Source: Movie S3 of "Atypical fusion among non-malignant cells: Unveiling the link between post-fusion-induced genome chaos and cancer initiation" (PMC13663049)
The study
The authors co-culture two populations of non-transformed human M13SV1 breast epithelial cells, one with H2B-mCherry and one with H2B-GFP, select double-fluorescent hybrid clones formed by spontaneous cell fusion, and follow these from early to late passages.

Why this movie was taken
It is part of the high-resolution 3D live imaging of hybrid cells in mitosis. Cells were synchronised by double thymidine block and stained with Tubulin Tracker Deep Red (microtubules). Confocal z-stacks (63x oil, 0.25 µm slices, 37 °C) were deconvolved and rendered in 3D. Single panel. The yellow, orange and red solid surfaces are presumably H2B-labelled chromatin and the magenta/purple haze presumably tubulin; no colour key is given, and what the different surface colours mean is not stated. Clone and passage are not stated. Scale bar 10 µm; an XYZ axis box is at lower right. 23 frames; no clock is printed and the frame interval is not stated (sessions lasted 24 h).

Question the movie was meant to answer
How do the chromatin and microtubules of a hybrid cell behave over time during mitosis?

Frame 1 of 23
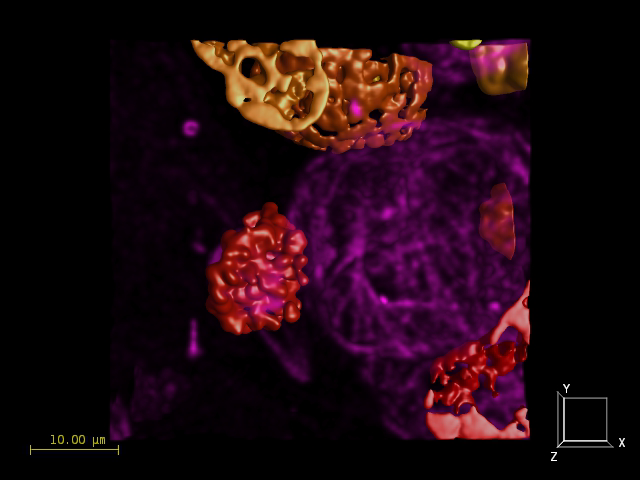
These cells are hybrids of two breast epithelial cells that fused, so each may start with roughly twice the usual chromosome and centrosome complement. In mitosis, chromosomes condense, microtubules from the spindle poles capture their kinetochores, and sister chromatids separate only once attachments satisfy the spindle checkpoint. Extra chromosomes and centrosomes make multipolar spindles and lagging chromosomes more likely, and the movie asks how a hybrid handles this. H2B reports the chromatin and Tubulin Tracker the microtubules.

One cell has already condensed its chromatin: it forms an isolated, knobbly mass about 11 by 15 µm, with blunt lobes that are probably chromosome arms or clusters of them. This fits prometaphase, or a metaphase plate seen nearly face-on. Tubulin signal over its lower part could be a spindle pole lying toward the viewer, but no spindle axis or pole number can be read yet. The neighbouring nuclei, cut off by the edge of the volume, have broad, perforated surfaces more like interphase chromatin, the holes probably being regions of low H2B signal such as nucleoli. The large adjacent cell keeps a filamentous, interphase-like microtubule network; its chromatin is mostly not rendered, so I cannot stage its nucleus. Synchrony is therefore incomplete in this field.

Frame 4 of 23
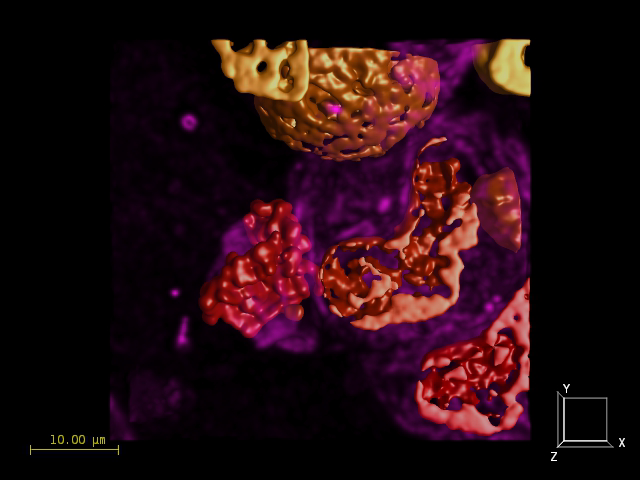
The mitotic cell is probably assembling its spindle and drawing its chromosomes toward a plate, still in prometaphase. Its rounded chromatin mass becomes angular, with blunt arms, while tubulin signal strengthens on at least two sides of it: a wedge in the upper-left notch and another beyond its lower-right edge. This fits microtubules from opposing poles pushing and pulling chromosomes into line, though the spindle turning relative to the viewer could contribute. The roughly three-armed outline also leaves a multipolar spindle possible; pole number remains unresolved. Small chromatin bodies lie at or just off the right-hand edge, perhaps chromosomes not yet congressed. No sister separation is visible.

The large neighbour can now be staged as interphase: its lobed, perforated chromatin and filamentous microtubules show no condensation or spindle. Its nucleus appears abruptly with flat cut faces, so it probably shifted into the imaged volume or crossed the rendering threshold, rather than forming anew. Lobed nuclei can follow faulty divisions or incomplete nuclear fusion, but its origin is not shown here.

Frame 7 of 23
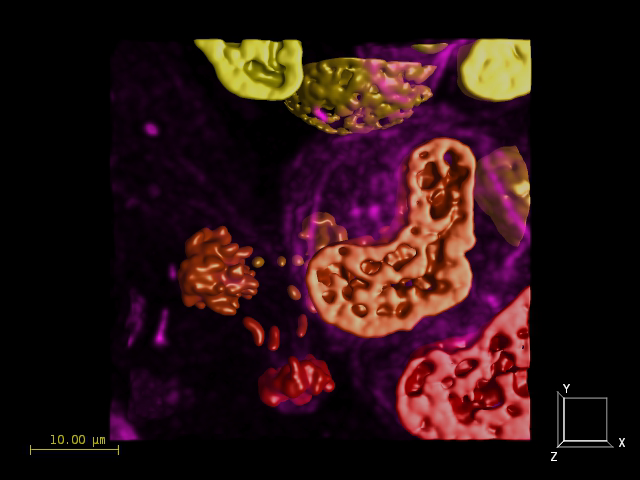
The mitotic cell has entered anaphase and is dividing its chromosomes unevenly, probably among three poles. Its chromatin stayed in one mass until it extended finger-like chromosome arms toward a tapering tubulin wedge, then split within a single frame step. Such an abrupt split fits separase cutting cohesin across all the chromosomes at once.

Two chromatin masses of unequal size now lie about 15 µm apart, the lower one capped by tubulin on its far side. A third, fainter body beside the interphase nucleus is probably another daughter set, although its overlap with that nucleus leaves some doubt. This makes the earlier three-armed outline look like a tripolar plate, so my emphasis on two opposing poles was probably wrong.

About seven small chromatin bodies lag along the paths between the masses. Merotelic attachment, one kinetochore held by two poles, could explain them, since it often escapes the spindle checkpoint; chromosomes that never congressed are another possibility. Extra centrosomes inherited through fusion could supply the third pole, but centrosomes are not labelled here.

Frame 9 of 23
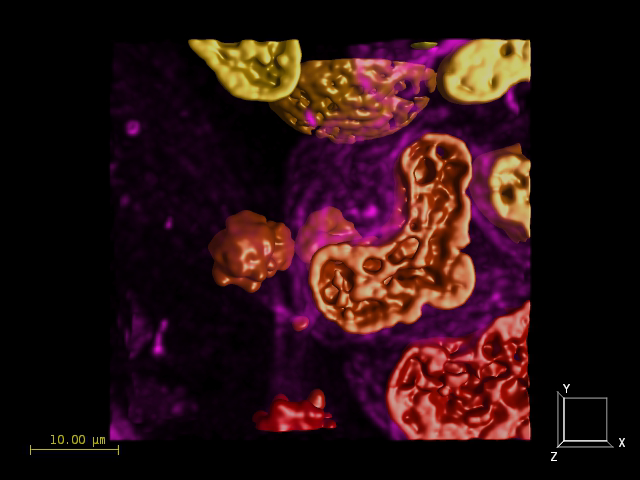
The dividing cell has moved from anaphase into early telophase, and most of its lagging chromosomes are no longer in the gaps between the chromatin masses. One laggard still lies in the midzone. Of the two that closed in on the lower mass, one has merged with it, while the other overlaps its edge as a knob that the rendering still treats as a separate body. The rest disappeared quickly, so they may have joined the upper sets or simply become hidden. Late resolution of merotelic attachments would explain the partial rescue.

The third body is now larger and clearly lobed, strengthening the tripolar reading. The upper-left and lower masses have moved from about 15 to 19 µm apart, consistent with spindle elongation, although the lower mass is now cut by the edge of the imaged volume. Their finger-like arms merge into smoother surfaces, as in chromosome compaction before nuclear re-formation.

The midzone laggard sits beside converging tubulin strands, probably central-spindle bundles gathered by a furrow, and could become a micronucleus. The two upper sets, after first staying apart, have drawn to about 9 µm in projection, so they may share one daughter cell; no membrane marker confirms this.

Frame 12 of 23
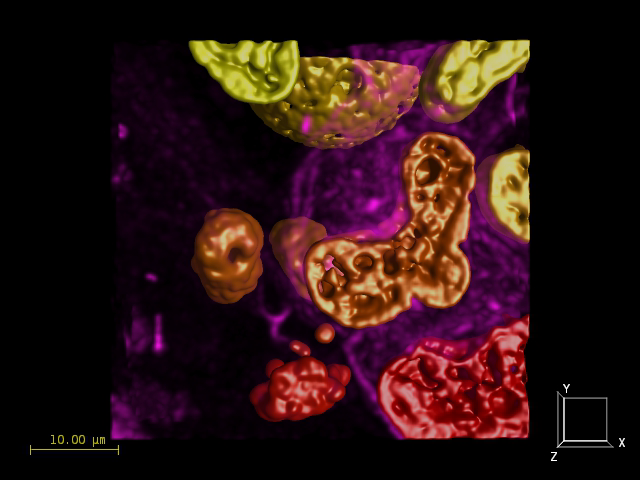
The dividing cell is now in late telophase and probably constricting in three directions at once. The broad tubulin strands between the chromatin masses have condensed into a compact, Y-shaped bundle whose arms point roughly toward the three masses. Furrows squeezing the central spindles of a tripolar division would produce this shape; in another hybrid of this study that divided in two, the midzone narrowed into a single two-ended bundle instead. My suggestion that the two upper sets share one daughter is therefore weaker, though without a membrane marker it stays possible.

The upper-left chromatin has smoothed into a rounded body with a central dimple, probably the ring-like form chromatin takes around a pole as the nuclear envelope reassembles. The third set has also smoothed and lengthened. The lower mass, now wholly inside the volume, stays lobed and has moved back toward the bundle.

Two small chromatin bodies lie apart beside the lower mass: an elongated one, probably the midzone laggard, and a rounded one, probably the former knob, which is moving away from the mass. Both are candidates for micronuclei.

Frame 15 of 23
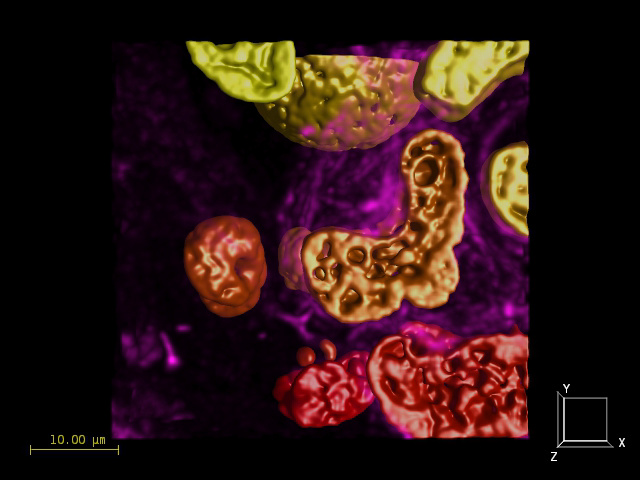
The daughters are probably leaving mitosis and rebuilding nuclei. The upper-left chromatin has swollen from about 8 by 10.5 to 9 by 11.5 µm, its surface is now grooved, and its central dimple has shifted into a side notch. The lower mass has lost most of its lobes and become rounder and furrowed. Swelling and furrowing fit chromatin decondensing as a new envelope imports protein, though a change in tilt could add to the apparent size.

The third set looks smaller because more of it lies behind the interphase nucleus, so its growth cannot be judged. The Y-shaped tubulin bundle persists, consistent with a midbody-like link between three daughters, but completed abscission is not shown.

Chromatin outside the main nuclei is more extensive than I counted. The departing rounded body passed behind the interphase nucleus, while a lobe on the lower mass separated as another rounded body beside the elongated one. Staying apart as nuclei re-form makes these two likelier micronuclei.

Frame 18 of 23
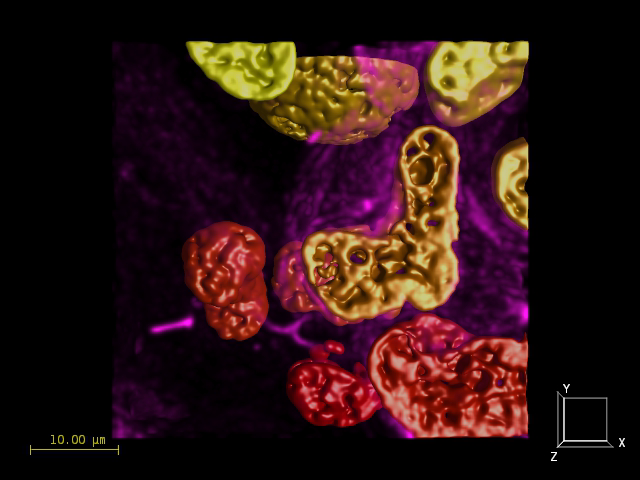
The daughters are in early G1, probably rebuilding misshapen nuclei. The upper-left nucleus now reads as bilobed, about 9.5 by 13.5 µm: a second lobe, only a rim behind the main body before, came into view over two frame steps. That is faster than overall growth, so turning or unfolding of the nucleus probably exposed it. A ring-like telophase chromatin mass, or one sealed in an envelope before its chromosomes had clustered, could give this shape. Fine pits and grooves on both lobes fit continuing decondensation.

The lower nucleus has become oval and pitted, and its rear lobe is no longer seen. Its two small chromatin bodies have drawn together until they meet each other and the nucleus: the rendering shows all three as one surface. Contact at this resolution is not proof of fusion, so each may be a micronucleus pressed against the nucleus or a bud of it. The third set shows more area beside the interphase nucleus, through exposure or growth.

The Y-shaped tubulin bundle keeps its three arms, now brighter and more extended, as expected if the links are compacted and stretched while the daughters spread; abscission is probably incomplete. The separate bright tubulin rod has moved and turned beside the upper-left daughter. It was present before anaphase, so it may be a cilium or a midbody remnant of an earlier division, not of this one.

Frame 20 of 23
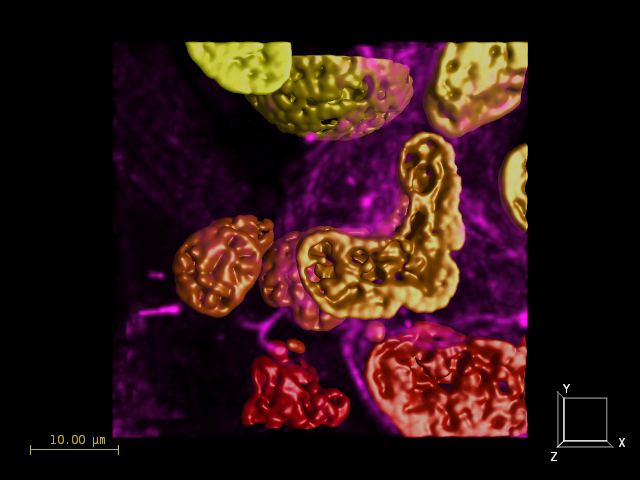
The three daughters are probably spreading and shifting in early G1 while their nuclei go on decondensing without becoming regular. The upper-left nucleus shows coarser, worm-like grooves, and its second lobe, still below the main body one frame earlier, is replaced by one projecting beyond the opposite side. The nucleus probably rolled rather than remodelled, although two different lobes could also explain it. The lower nucleus has moved about 4 µm away from its large neighbour and become angular and deeply folded, though its flat base may be cut by the imaged volume. The third nucleus shows more of itself, with a lobed lower end.

A rounded chromatin body about 2 µm across has emerged beside the interphase nucleus. It may be the body that passed behind it earlier and is a likely micronucleus. The two bodies by the lower nucleus have different fates: the elongated one comes free and stays separate, as a separately enveloped body would, while the rounded one remains joined to the nucleus, by frame 20 through a short stalk. A nuclear bud, or a micronucleus tethered by chromatin, fits the stalk better than a free micronucleus. One tubulin arm ends at this rounded body; the Y-shaped link persists, its left arm fainter, so abscission remains unproven.

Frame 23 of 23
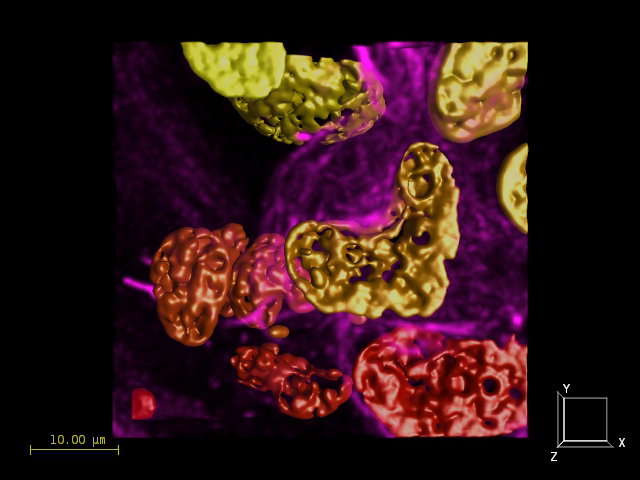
The hybrid ends the movie with three unequal, misshapen daughter chromatin masses in probable early G1, with some chromatin still outside them. The upper-left nucleus lengthens to about 13 µm and, with the third, shifts roughly 2 µm away from the interphase nucleus, as nuclei sharing one cell or moving with neighbouring cells would. It shows a projecting lobe at one end and a narrower extension at the other, so it may have more than two lobes. The lower nucleus, its base now fully imaged, opens into a long meshwork. This fits decondensation, but the interphase nuclei also look more perforated, so fading H2B signal or the surface threshold may contribute.

The elongated micronucleus candidate stays separate. Its rounded partner stays continuous with the lower nucleus and ends as a knob on it, which favours a bud or a reabsorbed fragment over a free micronucleus. The candidate by the interphase nucleus persists, partly hidden.

The Y-shaped tubulin link keeps three arms until the final frame step. Its junction then lies across the near face of the third nucleus: tubulin still runs between the upper-left and third nuclei, while the arm to the lower nucleus is reduced to a faint tail. The lower daughter's bridge may have been cut first, leaving the upper two linked, but microtubule disassembly or rotation could look the same, so whether three separate cells formed remains unproven.

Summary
In mitosis, microtubules attach to condensed chromosomes, and sister chromatids separate once the spindle checkpoint is satisfied. Fusion can supply extra chromosomes and centrosomes, which favours multipolar spindles. No clock is given, so times are frame numbers.

In frames 1–4 one hybrid cell held its condensed chromatin in a single mass that became roughly three-armed, fitting prometaphase to metaphase. Between frames 4 and 7 it split within one frame step into masses of unequal size, with about seven small chromatin bodies lagging between them. By frame 9 a third, partly hidden lobed set made a tripolar anaphase likely, and most laggards had joined larger masses or gone from view. By frame 12 the tubulin between the sets had condensed into a Y-shaped bundle. From frame 15 to 23 the chromatin decondensed into misshapen probable early-G1 nuclei, some of it still outside them. At the last step the Y lost most of its arm to the lower nucleus. Neighbouring cells stayed in interphase.

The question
The movie answers the question partly. Chromatin behaviour is the clearest part: this cell condensed its chromosomes, separated them unequally, probably into three sets, left laggards behind and rebuilt irregular nuclei (frames 4, 7, 9, 12, 18 and 23). Microtubule behaviour is less clear. Tubulin wedges flanked the chromosomes early, and a three-armed midzone bundle formed by frame 12 and persisted, growing brighter, until nearly the end. Another hybrid in this study, dividing in two, also left laggards but formed a single two-ended midzone bundle; so the Y shape, more than the laggards, points to three poles. Spindle poles were never clearly resolved, and neither centrosomes, kinetochores nor membranes were marked. Tripolarity is therefore inferred, and completed abscission is unproven. One cell of unstated clone and passage, without an unfused parental control, cannot show that fusion caused this behaviour. The dye is a further caution: some live tubulin probes are taxane derivatives (PMC8609524), and low-dose paclitaxel can itself make spindles multipolar (PMC10602348). I could not confirm this dye's chemistry or dose.

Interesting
1. Chromatin outside the main nuclei had different fates. Most laggards were lost as separate bodies by frame 9. An elongated body and one beside the interphase nucleus stayed apart into probable G1, although the elongated one touched the lower nucleus at frame 18. A rounded body split from the lower mass between frames 12 and 15, rejoined it by 18, and hung on a short stalk at 20. Late correction may rescue many chromosomes while others form micronuclei or nuclear buds. Confidence is moderate, because some were hidden and contact can look like fusion. Centromere and lamin B1 labels, with single-body tracking, would test this.

2. A single Y-shaped tubulin bundle seems to link three daughters for many frames (12 to about 22), and at frame 23 tubulin still joins the upper two while the arm to the lower one has faded. Three furrows may share one midbody, and one bridge may be cut before the others or two sets may end up in one binucleate cell. In colorectal cancer cells, about half of multipolar divisions failed cytokinesis (PMC2719800). I am fairly sure of the shape but not of the outcome. Membrane, CEP55 and centrin markers with longer imaging would test it.

3. The large interphase neighbour has a bent, lobed nucleus about 20 µm across from its appearance at frame 3 to the end. It may be polyploid, from incomplete nuclear fusion or an earlier failed division. The bend is steady, but the nucleus is cut by the imaged volume, so its full shape and size are unknown and its origin is a guess. DNA-content measurement, chromosome FISH and lineage tracing from fusion would distinguish these.

